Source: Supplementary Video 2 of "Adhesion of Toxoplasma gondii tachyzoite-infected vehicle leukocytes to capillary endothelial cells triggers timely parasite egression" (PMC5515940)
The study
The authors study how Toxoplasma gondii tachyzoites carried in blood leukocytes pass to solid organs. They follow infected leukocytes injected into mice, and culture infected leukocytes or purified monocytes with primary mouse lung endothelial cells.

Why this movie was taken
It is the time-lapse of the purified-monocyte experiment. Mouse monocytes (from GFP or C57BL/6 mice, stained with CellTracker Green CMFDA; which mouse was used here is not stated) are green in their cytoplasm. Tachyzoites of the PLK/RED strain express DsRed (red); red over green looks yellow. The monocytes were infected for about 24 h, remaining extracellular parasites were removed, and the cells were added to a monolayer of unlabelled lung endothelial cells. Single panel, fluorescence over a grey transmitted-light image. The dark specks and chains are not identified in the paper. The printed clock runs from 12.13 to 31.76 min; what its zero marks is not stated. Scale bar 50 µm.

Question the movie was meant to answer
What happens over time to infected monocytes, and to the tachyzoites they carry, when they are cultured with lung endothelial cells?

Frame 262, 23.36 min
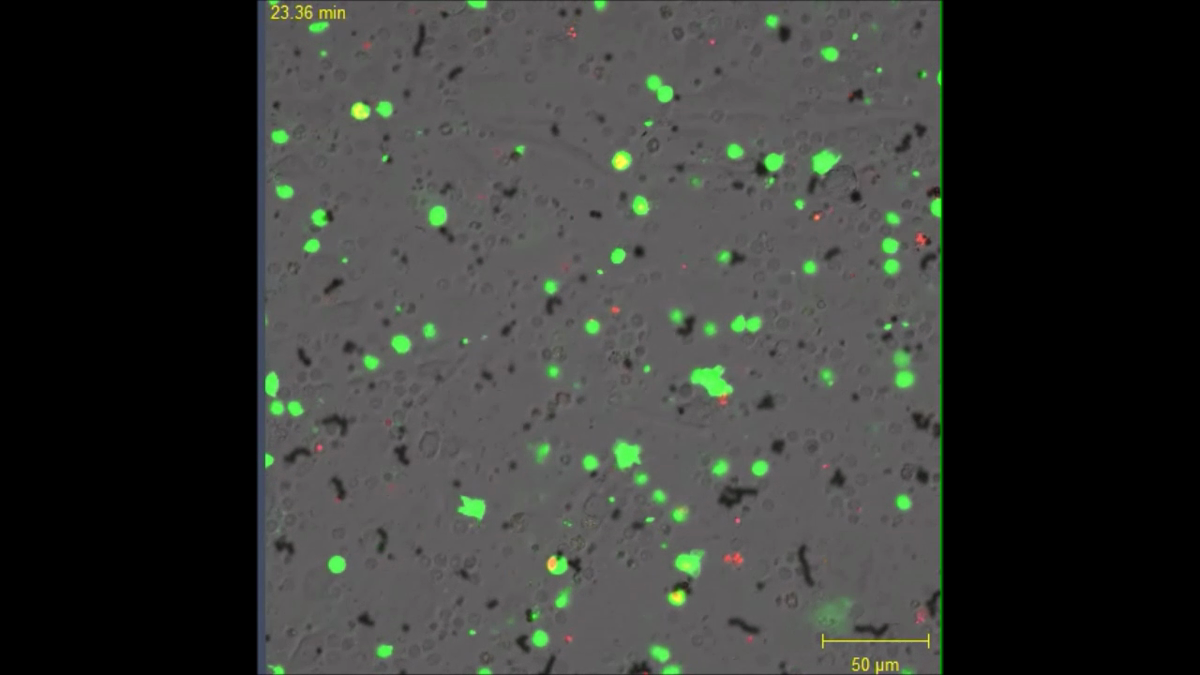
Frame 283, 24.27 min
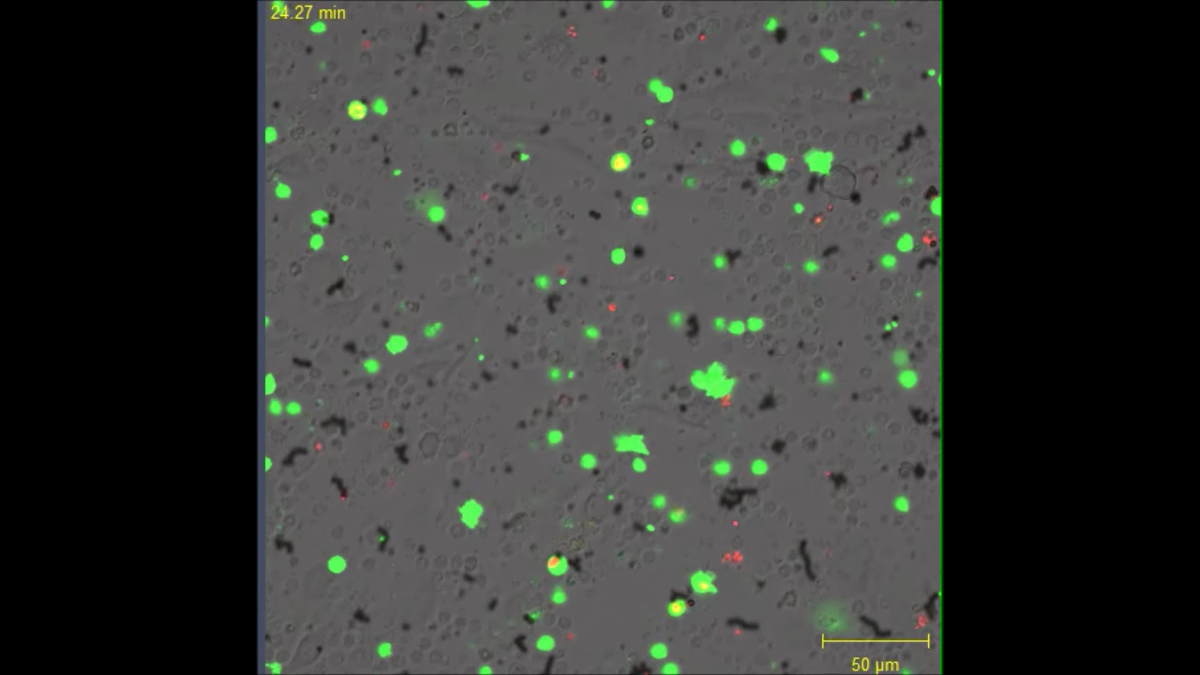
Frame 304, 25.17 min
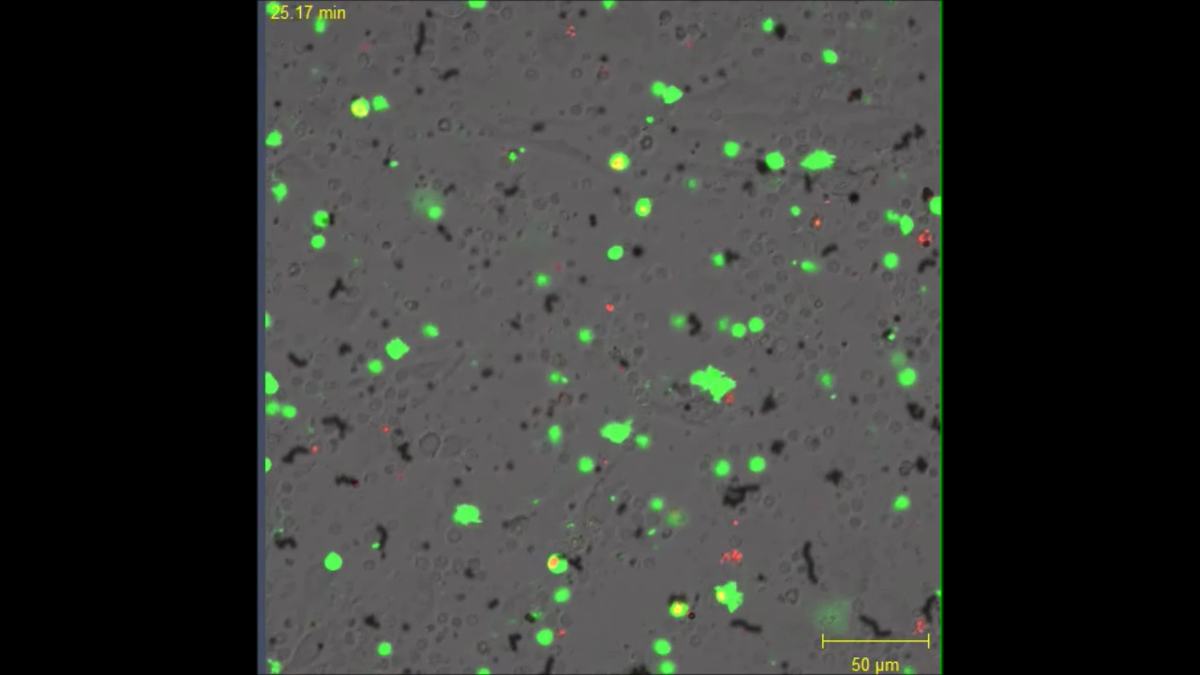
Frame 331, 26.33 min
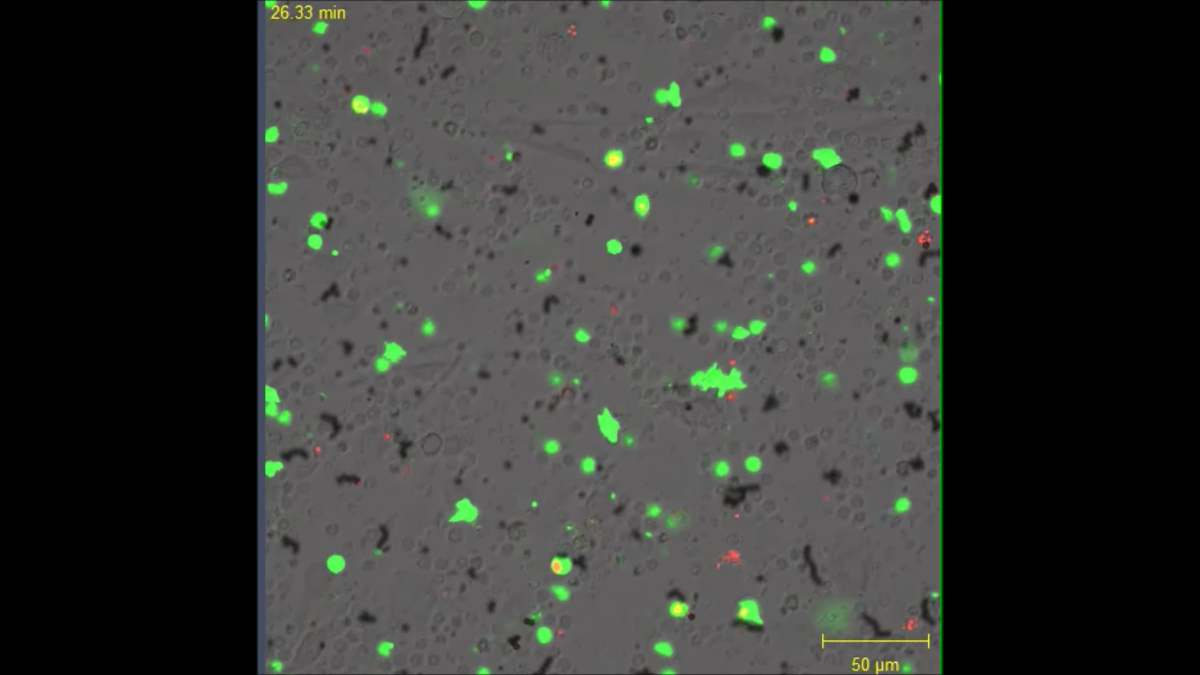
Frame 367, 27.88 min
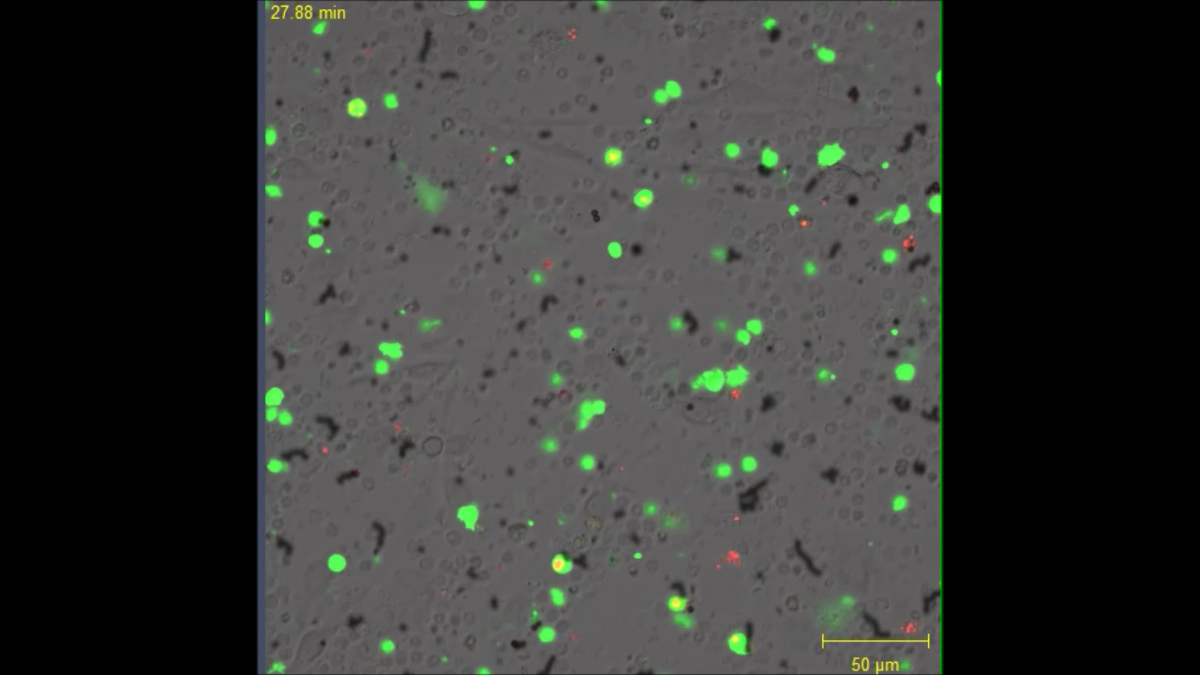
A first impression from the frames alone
A full-sized uninfected monocyte shrinks in focus as a diffuse labelled halo grows beside it, then only the halo remains: a diapedesis-like sequence. Seen: this cell is bright and changes shape until about 23.4 min. By 23.9 min it is a smaller compact body with a dim patch on one side. The compact part shrinks through about 26.3 min. By about 27.2 to 27.8 min only a broad haze is left, and it persists to the end with a small shift in position. Known: in other systems leukocytes cross endothelium in minutes, with the body shrinking on one side of the layer while it spreads on the other. Inference: the label is redistributed into an out-of-focus or flattened compartment. That could be passage through or under the endothelium, flat spreading, or slow leakage into a ghost. It differs from the carrier ruptures, which clear within about 40 s and leave no lasting haze. The notes mention only the first step of this sequence. It also limits the statement that only infected cells lose their sharp label: uninfected cells can lose it too, but slowly.

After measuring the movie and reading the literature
One uninfected monocyte perhaps slips beneath the endothelium
In one culture of Toxoplasma-exposed mouse monocytes on lung endothelial cells, one monocyte with no visible parasite drained over about four minutes from a bright compact body into a broad blurred patch that stayed labelled and moved, which could be passage under the endothelium but was not tested in depth.

Monocytes on endothelium are expected to cross it. The source paper used this movie for something else: infected monocytes bursting to release parasites. One parasite-free cell in the upper left does something different. What cannot be tested here comes first: there is no z-stack, junction marker or viability dye, so any statement about being under the endothelium is inference.

Seen: until about 23 min the cell is large, spiky and saturated, with no red. Over the next four minutes its bright body goes from 281 pixels to none, almost in place, while a one-sided halo grows to 1,126 pixels. The haze persists to the end, moves about 11 µm and changes shape. Its edges are about 9 pixels wide, against 5 for a defocused round cell. This happens in 1 of 13 red-free large tracks.

It does not look like rupture. A measured carrier loses over 90% of its green in about 0.4 min, and both red-positive cells found to lose all label left no haze. Haze can also be reversible: at the upper right one becomes a full spiky monocyte within a minute, and at the lower right one repeatedly extends and retracts a bright knob. These are one case each, and the upper-right cell may instead be climbing over a round object.

Measurements against the reading: focus softens somewhat late, around the target as well; six small uninfected cells also dim, most after 25 min, leaving much smaller spots; the target's summed signal falls, though clipping makes this unreadable; and the lower-right haze loses more than half its signal over the movie.

I put passage or crawling under the endothelium at 0.58, thin spreading at 0.25, and rising above the focal plane at 0.10. Entry under a free edge would still be under-crawling, but not true diapedesis.

The paper does not mention this in the text and supplement read. All four figures were opened; Fig. 3d contains the final haze in all three panels, unmarked. Video 1 has no transition.

The biology is known: forward and reverse crossing is scored in human monocytes, a shrinking bright remnant is described in neutrophils, and wandering beneath endothelium too. Toxoplasma work reports more crossing by infected dendritic cells than unchallenged ones. What is left is a single bystander example in an egress assay, worth a z-stack with a junction marker.

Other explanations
1. Flattening on top, or onto bare substrate in a gap (about 0.25). For: a thin cell is dim and broad. Against: near-fixed emptying point, no bright nuclear region, very wide edges. Not excluded.
2. Rising or climbing above the focal plane (about 0.10). For: depth direction is unmeasured. Against for the target: no raised object seen there. For the upper-right cell this rival is stronger (about 0.35), as it stays within a ~19 µm round outline it may be climbing over.
3. Slow leakage or a dying ghost (about 0.04). For: summed signal falls. Against: movement and shape change; ruptures clear by over 90% in ~0.4 min and leave nothing.
4. A second cell (about 0.02). Against: halo and body change together and are joined.
5. Defocus, drift or splicing (about 0.01 as sole cause). For: mild defocus is real and explains the small cells. Against: other large bodies stay saturated and the halo is one-sided and mobile.

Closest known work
Nearest: PMC13403075 (opened in passages): human monocytes on HUVEC under flow, forward and reverse crossing scored as phase-grey to phase-dark and back. Same: live single-monocyte crossing and return. Differs: human, flow, phase contrast, diabetes question, no parasite.
PMC3634075 (opened in passages): neutrophils darken under endothelium with a bright remnant above, with repeat attempts; closest in appearance. Different cell, no label.
PMC8167051 (opened in passages): neutrophils deform and wander beneath endothelium; like the moving haze.
PMC12523990 (opened in passages): monocyte reverse crossing from ~45 min after entry.
PMC4956249 (opened in passages): JAM-C limits monocyte reverse crossing.
PMC8254729, PMC9381734 (opened in passages): Toxoplasma-infected dendritic cells cross endothelium more than unchallenged ones; population assays, not an uninfected bystander monocyte sequence.
Left as new: only the setting, one apparently uninfected mouse monocyte in a Toxoplasma egress co-culture.

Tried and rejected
- Label conservation: unusable because bodies are clipped; as measured the sum falls.
- Claim that uninfected cells in general do this: rejected. 1 of 13 red-free large tracks does so; the six dimming small cells are not counted because they coincide with defocus.
- Normalised gradient: noisy for dim objects; replaced by edge width, which still favours blur but is affected by clipping in bright bodies.
- Automatic track endings: most are breaks or merges with bright pixels remaining; the large endings at (721,377) and (900,359) are of this sort.
- First track of the upper-right cell jumped to a neighbour before 15.5 min; replaced by a fixed box.
- Haze scan objects at the bottom edge near (883,664): compact dim cell or annotation area on viewing, not a transition.

